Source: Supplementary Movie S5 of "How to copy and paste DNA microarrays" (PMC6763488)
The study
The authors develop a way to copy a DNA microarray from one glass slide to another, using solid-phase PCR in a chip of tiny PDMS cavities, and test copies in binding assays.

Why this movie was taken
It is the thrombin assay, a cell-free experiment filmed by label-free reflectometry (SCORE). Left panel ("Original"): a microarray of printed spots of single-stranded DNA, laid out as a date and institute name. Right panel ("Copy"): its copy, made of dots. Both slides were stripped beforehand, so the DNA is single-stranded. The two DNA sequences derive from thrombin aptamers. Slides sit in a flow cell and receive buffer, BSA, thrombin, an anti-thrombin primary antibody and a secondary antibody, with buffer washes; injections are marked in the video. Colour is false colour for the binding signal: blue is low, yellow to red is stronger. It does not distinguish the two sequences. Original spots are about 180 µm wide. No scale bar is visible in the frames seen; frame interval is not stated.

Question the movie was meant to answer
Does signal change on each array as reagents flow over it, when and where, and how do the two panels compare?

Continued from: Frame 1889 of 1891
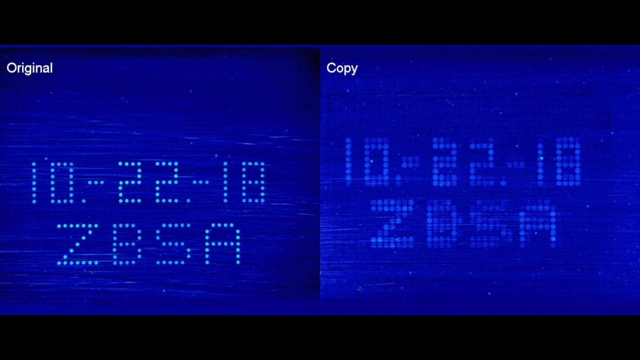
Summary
Single-stranded DNA tethered to each slide should fold into thrombin aptamers, and each captured protein becomes a platform for the next. The original's printed strands gain a layer from the first frames, before the thrombin label, and peak near frame 261. They then release thrombin while the label is still on, down to 30–40% by frame 809. The copy's strands respond from about frame 100, weakly and mainly in "10", "18" and "B" (frame 309), and sink to the edge of detection in the wash (frame 937). Primary antibody builds clearly on both arrays (frame 1177). In the wash it stays on the original, while the copy loses about a fifth to a quarter and keeps the rest (frame 1445). Secondary antibody adds another layer (frame 1693) that persists to frame 1889. Brief dips at each slide's margins most likely mark its own flow switches. They are spaced about 300, 600, 300, 200 and 300 frames, matching the step lengths in seconds of a related protocol [PMC7113318], so one frame is probably about one second. The original's switches come 80–110 frames before the copy's, so the panels are not synchronous and the labels fit the copy better.

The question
Signal does change on both arrays, along the DNA layout. Thrombin gives a weak rise that largely washes out (frames 309, 573 and 937). Primary antibody gives a clear rise (frame 1177) and secondary antibody another (frames 1693 and 1889). The copy reproduces the date and "ZBSA", with thicker strokes, an uneven layer and about 30% of the original's signal after primary antibody. It appears later because its reagents arrive later, and its antibody rises take about as long. The movie answers when, where and how the panels compare for the antibody steps and for thrombin on the original, and only weakly for thrombin on the copy. It does not prove thrombin-specific capture, because there is no thrombin-free control. BSA blocking was probably done before the movie.

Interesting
1. On the original, "22", "Z" and "A" keep more thrombin in the wash (about 39% against 30%), carry more primary antibody and lose none of it, while "10", "18", "B" and "S" keep less and lose about 4% (frames 937, 1241 and 1445). These two groups may be the two aptamer sequences. In other work a 15-mer aptamer binds thrombin with nanomolar and a 29-mer with subnanomolar affinity [PMC3231252]. Fairly sure of the grouping, unsure of the cause, since DNA density could differ too. Labelled complementary probes for each sequence would test it.

2. Secondary antibody adds nearly the same signal per dot on both slides, although the copy holds only about a quarter as much washed primary antibody (frames 1445 and 1889). Crowding on dense printed spots may limit secondary binding; a display that is not proportional to mass would look similar. Moderate confidence in the ratio, low in the cause. A dilution series of printed DNA would test it.

3. On the copy, "22", "Z" and "A" barely respond to thrombin yet gain clear antibody layers (frames 309 and 1177). In the companion dCas9 movie the copied "10", "18" and "B" are also strongest, so copied DNA may simply be denser there. A small, tightly held thrombin layer probably explains the antibody signal elsewhere, but direct antibody–DNA sticking would look similar. Moderate confidence. Omitting thrombin, scrambling the aptamers and replacing potassium with lithium would separate these explanations.

